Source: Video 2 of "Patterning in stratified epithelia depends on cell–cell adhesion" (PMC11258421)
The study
The authors grow HaCaT cells, an immortalized human skin keratinocyte line, as confluent sheets in high-calcium DMEM with 10% FBS, and study how the cells arrange themselves in space and how culture conditions affect this arrangement.

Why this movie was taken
It follows a cultured keratinocyte sheet after its medium was replenished. It is a single-panel, phase contrast time-lapse with no fluorescent marker; grey levels are optical contrast only. The cells were kept at 37°C and 5% CO2 on the microscope. The printed clock gives hours and minutes, running from 00:00 to 38:15; the frame count suggests about 15 min between frames. No scale bar is visible in the frames supplied. The text available does not state the exact culture day at 00:00, the delay between medium replenishment and the first frame, or whether the cells are parental or single-cell-cloned.

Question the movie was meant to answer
How, if at all, do the positions, movements and local density of the cells in the sheet change over time after the medium is replenished?

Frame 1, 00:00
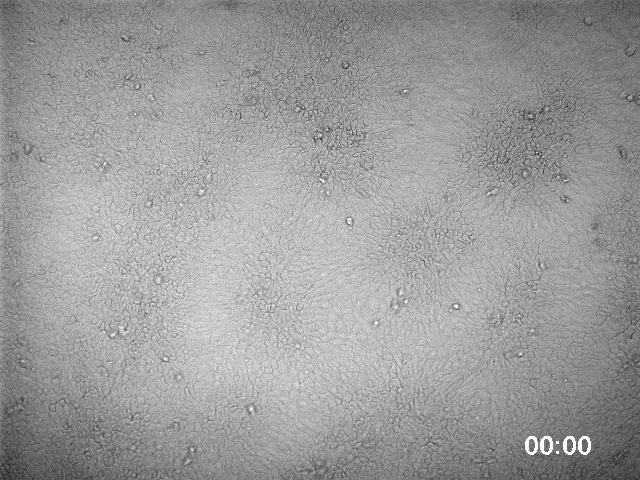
HaCaT keratinocytes form a continuous epithelial sheet here, and at the start of the movie that sheet is already unevenly organised. Several islands of compact, crisply outlined cells, each many cells across, sit within smoother territory where single borders are hard to resolve. Around some islands the neighbouring cells look elongated and point radially toward the centre, as if stretched between clusters. Cells are therefore probably packed more densely in the islands and spread flatter between them, although phase contrast also responds to cell height and border shape, so it does not measure density directly. The few bright, rounded bodies are probably dividing, dying or extruded cells.

In other work, high calcium lets keratinocytes assemble E-cadherin junctions and desmosomes, which couple their actomyosin cytoskeletons. A pull by one cell is then passed to its neighbours, so crawling, contraction and adhesion become collective. Serum supplies growth factors and bioactive lipids that can change motility, contractility and proliferation.

Replenishing the medium renews those signals and nutrients, and the movie asks whether the islands persist, disperse or re-form. The radial alignment hints at tension or migration directed along these lines, but one frame cannot show movement, nor whether this pattern preceded the medium change.

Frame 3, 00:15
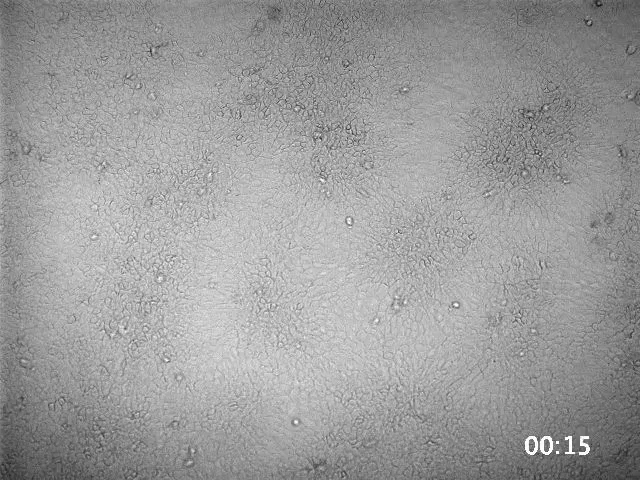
The keratinocyte sheet holds its arrangement over these first 15 minutes: every compact island stays in place, and the elongated cells around several of them still point toward the centres. That is expected if cell-cell junctions and attachment to the substrate hold neighbours together, because confluent epithelial cells generally crawl only a fraction to about one cell length in this time. Fresh serum could already be changing signalling inside the cells, but no collective flow or change in packing is visible yet.

Cell borders look somewhat crisper in the islands and in parts of the flatter territory between them. A small focus shift could explain this, so it is not evidence of contraction or crowding.

Some rounded bodies keep their positions, while others vanish or appear elsewhere with no matching shift in the cells beneath. The mobile ones are probably loose, dead or shed cells drifting above the sheet, so they should not be read as keratinocyte migration.

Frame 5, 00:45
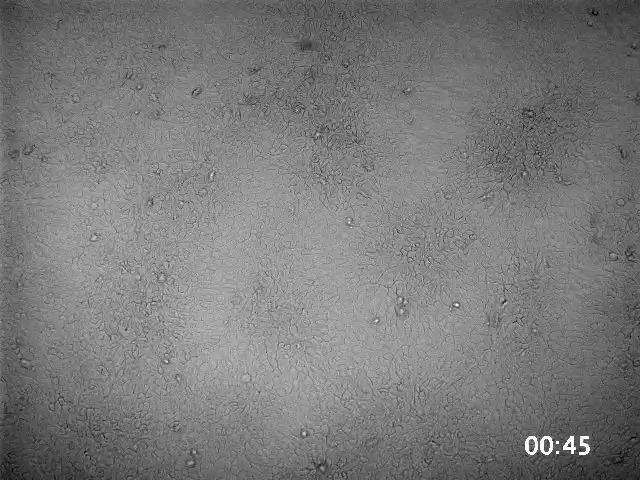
The keratinocyte sheet still keeps its large-scale pattern 45 minutes into the movie: the compact islands stay centred where they were, and no stream of cells enters or leaves them. Junctions and substrate adhesion probably still hold neighbours in place.

The islands have not begun to fade. The whole field dims by about a fifth and fine detail is lost, so cell outlines and the radial arrays around the smaller islands are harder to see, but the islands remain as dark relative to their surroundings as at the start. That dimming is an imaging effect, not cells flattening.

A slight response may nevertheless have started. Following the sheet's fine texture suggests that island territory has widened by a few per cent in area while the territory between has narrowed slightly. That is what crowded cells would do if they began to relax or spread against stretched neighbours. In quiescent HaCaT sheets, serum raises traction within 10 to 30 minutes (PMC9371707), so an early mechanical change is plausible, but one this small needs later frames to confirm it.

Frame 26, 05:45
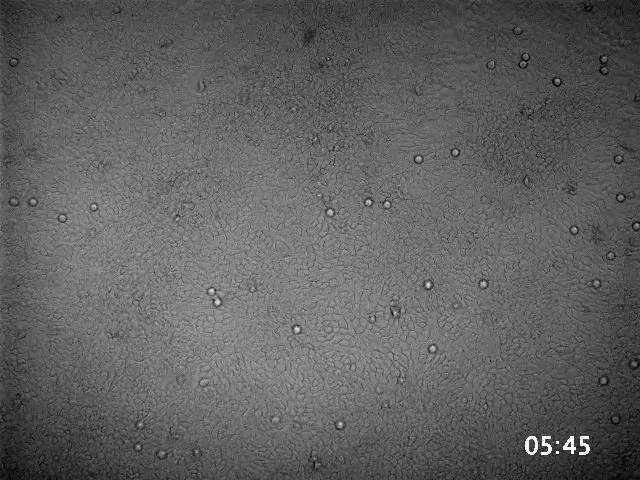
The keratinocyte sheet is becoming more even because its compact islands spread in place. Little fades until about 03:00; then island contrast falls to less than half by 05:45, while cells in the flatter territory become individually outlined and cobblestone-like. The two large upper islands persist but are fainter, with some stretched cells still between them. Tracked texture shows the islands expanding by roughly a tenth in area between 03:00 and 05:45 as the territory between them shrinks, so crowded cells are probably enlarging and letting stretched neighbours shorten without breaking the sheet.

Renewed serum or nutrients may have lowered contractility or strengthened spreading, but this movie alone cannot credit the medium.

Uniform round bodies rise from about ten at 02:30 to nearly forty by 05:45. They come from the sheet: in place, a cell first gains a sharp outline, then draws in to a bright sphere within 15 to 45 minutes. Cells entering mitosis round up this way, but many stay round for hours without visibly dividing, so stalled mitosis or loosening before death or extrusion is also possible.

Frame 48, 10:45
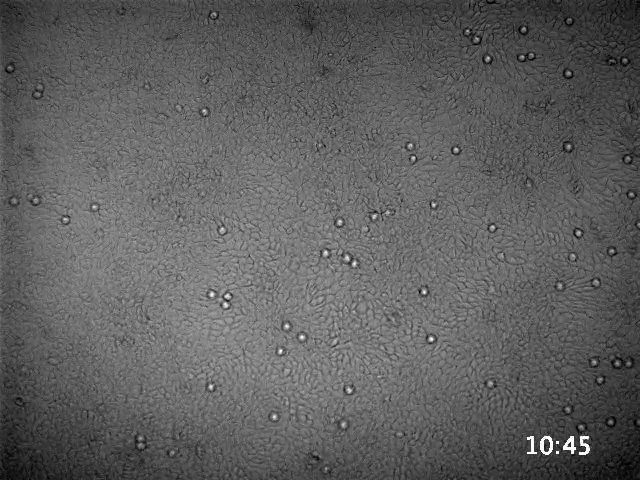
The keratinocyte sheet finishes evening out its old islands and begins to take on a new local order. The two large upper islands keep fading in place, with contrast lowest at about 09:00, and by 10:45 little more than a trace remains. From roughly 08:15, cells right of centre change from cobblestone to elongated, forming curved, aligned patches; by 10:45 stretched cells fan out at the right side and upper right. No matching compact islands are evident yet.

Neighbours elongating together suggests that motility or junction-transmitted tension is becoming coordinated, probably through actomyosin and cadherin coupling. Collective crawling and local contraction could both do this, and sharper contrast may exaggerate the change. Rounded cells near the centre shift together by about a cell length over five hours, as expected if they ride with the sheet.

Sheet cells keep rounding up, from about forty round cells to more than sixty. Rounding is not always final: one beside the aligned patches, round since about 04:00, turns angular and elongated from about 09:15, then dims back toward the texture of its neighbours. It probably respreads into the sheet, although collapse cannot be excluded.

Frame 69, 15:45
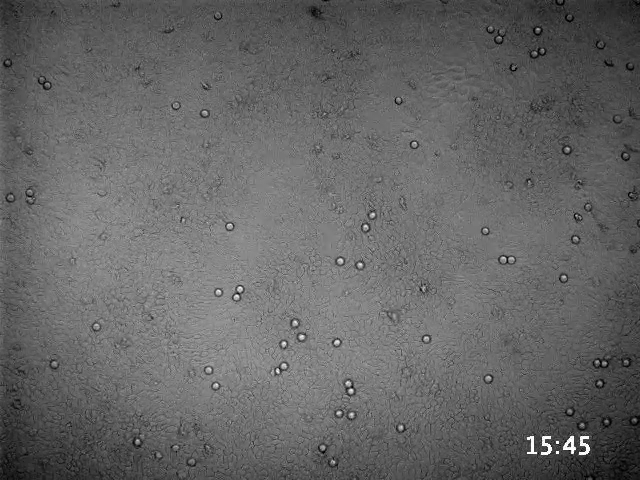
The keratinocyte sheet keeps rearranging its local order and begins to recover an old island. The fan of stretched cells on the right side shortens and blurs by about 13:30 to 14:00, while aligned cells appear nearer the centre, so alignment is transient, as shifting tension or crawling direction would make it. From about 12:30 a darker, tightly outlined patch emerges just right of centre and persists to 15:45. It overlaps the edge of the island that stood there at 00:00, so local crowding or contraction may be returning to that place.

Rounded cells in the upper right move together toward the right edge by about one to three cell lengths, and some at the right side move upward, while others barely move. Such regional differences argue against stage drift and support local flows of the coupled sheet.

Sheet cells still round up: on the right, an elongated cell beside an already round one draws in to a sphere between about 14:15 and 15:00, leaving a touching pair. The smoothing of the sheet between 14:45 and 15:45 coincides with sharper rims on the round cells, so a focus change probably explains it.

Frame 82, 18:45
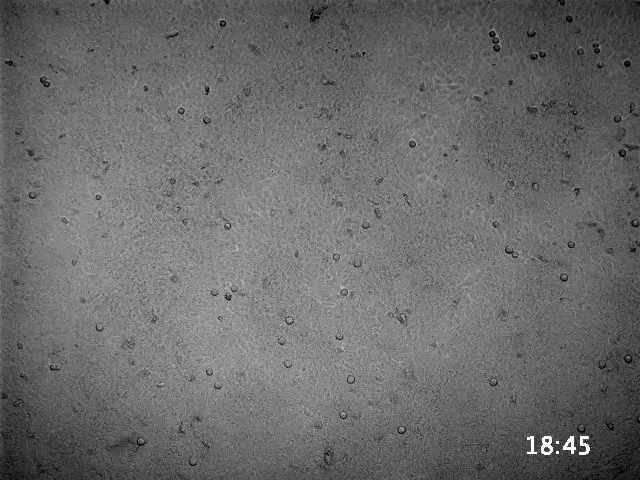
The keratinocyte sheet keeps moving slowly and unevenly, but its packing is hard to judge because the focal plane shifts: from about 17:15 cell borders fade or turn bright while the round cells darken. The loss of cobblestone outlines therefore should not be read as cells flattening. Broad, finely textured darker areas just right of centre and in the upper right outlast this shift. Both lie where compact islands stood at the start, so taller or more crowded cells are probably gathering at the old sites, though uneven focus could contribute.

Surviving round cells near the centre drift slightly up and left, those in the upper left move down, and a pair right of centre moves up and right, each by about a cell length or less. These differing directions fit local flows of the coupled sheet.

Many round cells disappear. Some first become granular and irregular, including one right of centre around 17:15, then fade. Having drawn in from the sheet and stayed round for hours, these cells are probably now dying, although others vanish without fragmenting and may have detached or respread.

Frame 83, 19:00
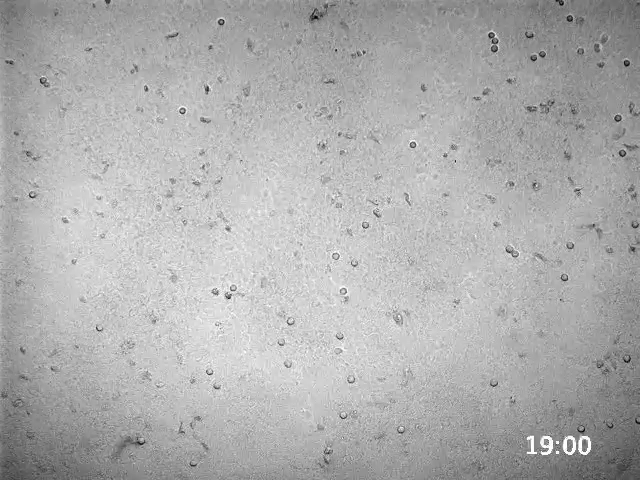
The keratinocyte sheet shows no resolvable rearrangement in these 15 minutes. Most surviving round cells keep their places to within a fraction of a cell length, as expected if the coupled sheet moves slowly. The sudden brightening of the whole field is a change in illumination or exposure, so it does not show that cells flattened. It also washes out contrast everywhere by about a third while leaving the pattern in place. The darker patch right of centre therefore looks almost gone although the sheet there has not changed, and the upper-right patch, which started stronger, stays visible. Both remain candidates for local crowding or greater cell height, but cell borders are too indistinct to judge packing directly.

The clearer change is in the rounded cells. One left of centre turns from smooth-rimmed to granular beside another that was already granular, while several in the left half and upper right lose their round outlines and leave small, irregular remnants. This stepwise breakdown supports death of cells that had rounded up out of the sheet, probably with loss of membrane integrity.

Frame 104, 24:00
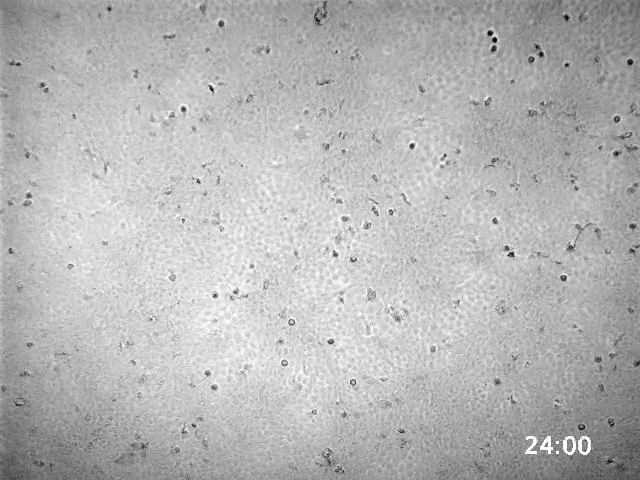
The keratinocyte sheet remains continuous, and its uneven packing becomes readable again. From about 22:15, and clearly by 24:00, cells around the centre reappear as a mosaic of broad, individually resolved cells. They border a darker, finely textured patch right of centre, where a few stretched cells lie along its edge; the upper-right patch also persists. Both patches occupy old island sites. Tracked texture shows island territory narrowing by about 3 per cent over these five hours while the territory between widens slightly, the reverse of the early spreading. Local crowding or contraction is therefore supported, though the round cells darken over the same hours and focus also changes.

The sheet has slowed. Most surviving round cells shift by no more than about a cell length in five hours, and the texture beneath moves at roughly a third of its pace before 18:45. Crowding or fading serum stimulation could explain this.

Rounded cells keep breaking down one by one: in a touching pair on the right, one becomes irregular by 20:45 and its partner by 24:00, which fits asynchronous death.

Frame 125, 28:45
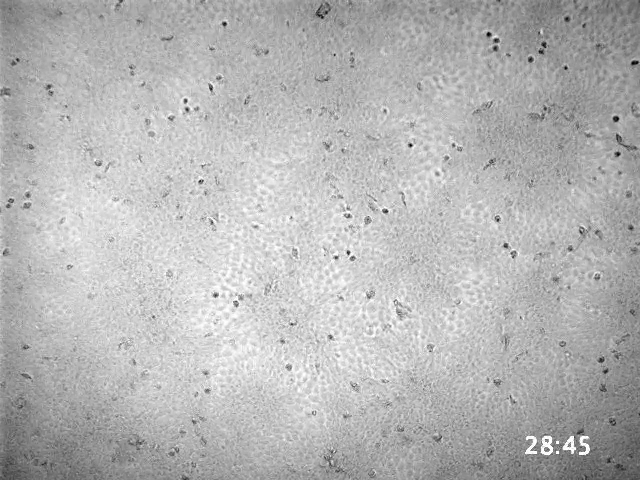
The keratinocyte sheet is sorting into a clearer mosaic of finely packed patches separated by belts of broader cells. From about 25:30 to 26:30, the patches right of centre and in the upper right stand out more, and by 28:45 another is discernible just below centre, with elongated cells fanning from its lower right edge. Broad, well-outlined cells form curved belts between them. All three patches lie on sites of islands present at 00:00, so the old pattern is returning rather than a new one forming.

Cells probably crowd or contract in the patches while junctional tension stretches their neighbours: tracked texture narrows by about 4 per cent in island territory over these hours and widens in the belts. Rounded cells and the texture around them mostly move less than half a cell length, so local shape change and short-range movement are likelier than long-distance streaming. The patches look less crisply outlined than at the start, but the focal plane differs, so this says little about cell borders.

Several remaining ring-like cells below centre and at the right become irregular, continuing the breakdown of rounded cells.

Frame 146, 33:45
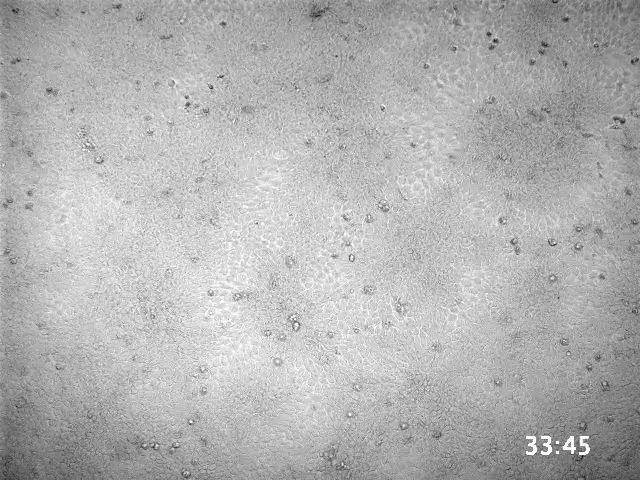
The keratinocyte sheet consolidates its mosaic in place: the finely packed patches in the upper right, right of centre and just below centre keep their positions for five hours. The upper-right patch stands out more strongly, and another becomes discernible beneath it on the right from about 30:30, with elongated cells along its outer side. Stretched cells converge on the patch below centre, clearest between about 29:45 and 33:00. Cells probably sustain local crowding or contractility there while junctions transmit tension to the broader cells around them. I see no streaming into the patches, so short-range shape change remains likelier than long-distance migration.

The broad-cell belts look fainter by 33:45, but outlines gradually change to thin bright lines across the sheet, so focus drift prevents reading this as loss of the belts.

Many irregular remnants vanish, while a few compact bodies appear, including beside the convergence point below centre by 32:00. Crowded epithelia can extrude cells, but loose cells settling would look the same.

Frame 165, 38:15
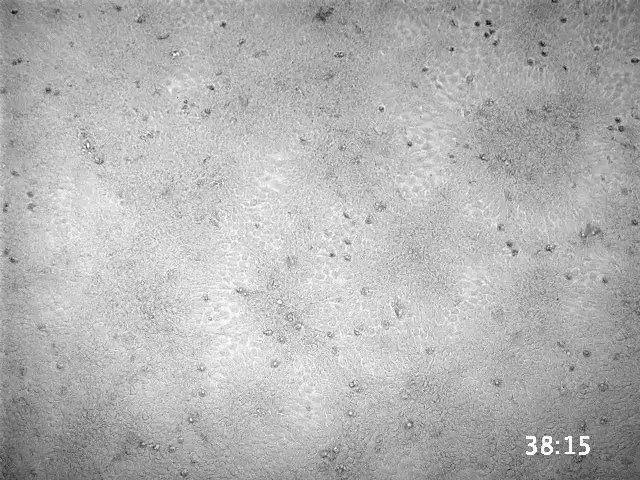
The keratinocyte sheet ends the movie by maintaining its mosaic and extending it. The established patches in the upper right, right of centre and just below centre stay in place, while fainter finely packed areas become readable in the left half. Another compact patch below and right of centre is clearest at about 35:45, when elongated neighbours point toward it and cells in several patches again show crisp outlines like those at 00:00. Sustained local crowding or contractility, balanced by tension through junctions, could hold this arrangement without long-distance streaming; the sheet is now almost still. Belts of broad cells fade around 35:15 to 35:45 and return in the same places by 38:15, so their earlier fading was probably a focus effect.

Rounded cells keep breaking down: one on the right turns irregular from about 35:45, and another below it fades by about 36:45.

Overall, the initial islands spread and faded within about 10 hours, then most re-formed at their original sites. Renewed medium followed by gradual depletion could explain this, but continued proliferation or ageing of the culture could also restore crowding.

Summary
The HaCaT sheet behaves as a coupled epithelium whose uneven packing relaxes and then returns without visible breaks. At 00:00, compact islands sit among flatter cells, some stretched radially toward them. From about 03:00 the islands spread in place and fade; their contrast is lowest near 09:00, and by 10:45 only traces remain. Between 08:15 and 18:45, transient aligned patches and differing regional drifts show slow, local flows. From about 12:30 the island right of centre begins to return, and from 24:00 finely packed patches bordered by broad cells deepen until 38:15.

Most patches occupy the original island sites, so the old pattern re-forms in place, although the upper central island recovers only weakly. Focus shifts, dimming in the first two hours and sudden brightening at 19:00 alter contrast without altering the sheet. Junctional tension, substrate adhesion and actomyosin contractility probably govern these changes, but the movie shows none of them directly.

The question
Largely answered for pattern and movement, only indirectly for density. Tracked texture shows island territory expanding by about a tenth or more in area between 03:00 and 10:45 while the territory between shrinks, then the reverse between 21:00 and 33:45. Thus local density probably falls in the islands and later rises, though cells were not counted. Movement is short-range: rounded cells drift up to about three cell lengths before 15:45 and usually less than one afterward, and the sheet slows to roughly a third after 19:00. I saw no long-distance streaming, unlike serum-deprived HaCaT sheets given serum, which move coherently over millimetres (PMC9371707).

This movie has no control, but the paper's other movies help. A sheet without a medium change starts nearly even and gains patches gradually over 72 hours, with no early fading. When medium is replenished without serum, the pattern stays in place past 13:45, while a serum-fed sheet largely loses it by about 07:00. Serum is therefore the likelier trigger of spreading. Depletion as the cause of the return remains untested, and later death in the serum-free sheet limits that comparison.

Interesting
1. Patches return at their original sites. The sheet may keep a positional memory in its substrate, matrix or persistent differences between cells, or the islands may never fully disperse. Confidence is high for the position match, low for the cause. Track labelled nuclei through repeated medium changes, then remove the cells and reseed on the retained matrix.

2. Islands expand as neighbours shorten, then contract as neighbours broaden, and stretched cells point toward them. Islands may be contractile centres whose pull serum relaxes. Confidence is moderate to high for the area changes, low for tension. Measure traction forces, cut junctions by laser at patch edges and inhibit ROCK or myosin II.

3. Sheet cells round up in place, each within 15 to 45 minutes, from about ten round cells at 02:30 to more than sixty by 10:45. Many stay round for hours; some then fragment, especially after 17:15, and at least one probably respreads. Stalled mitosis or loosening before extrusion could explain this. Confidence is high for rounding from the sheet, low for the cause. Combine a chromatin label with caspase and membrane-integrity dyes, and image side views.

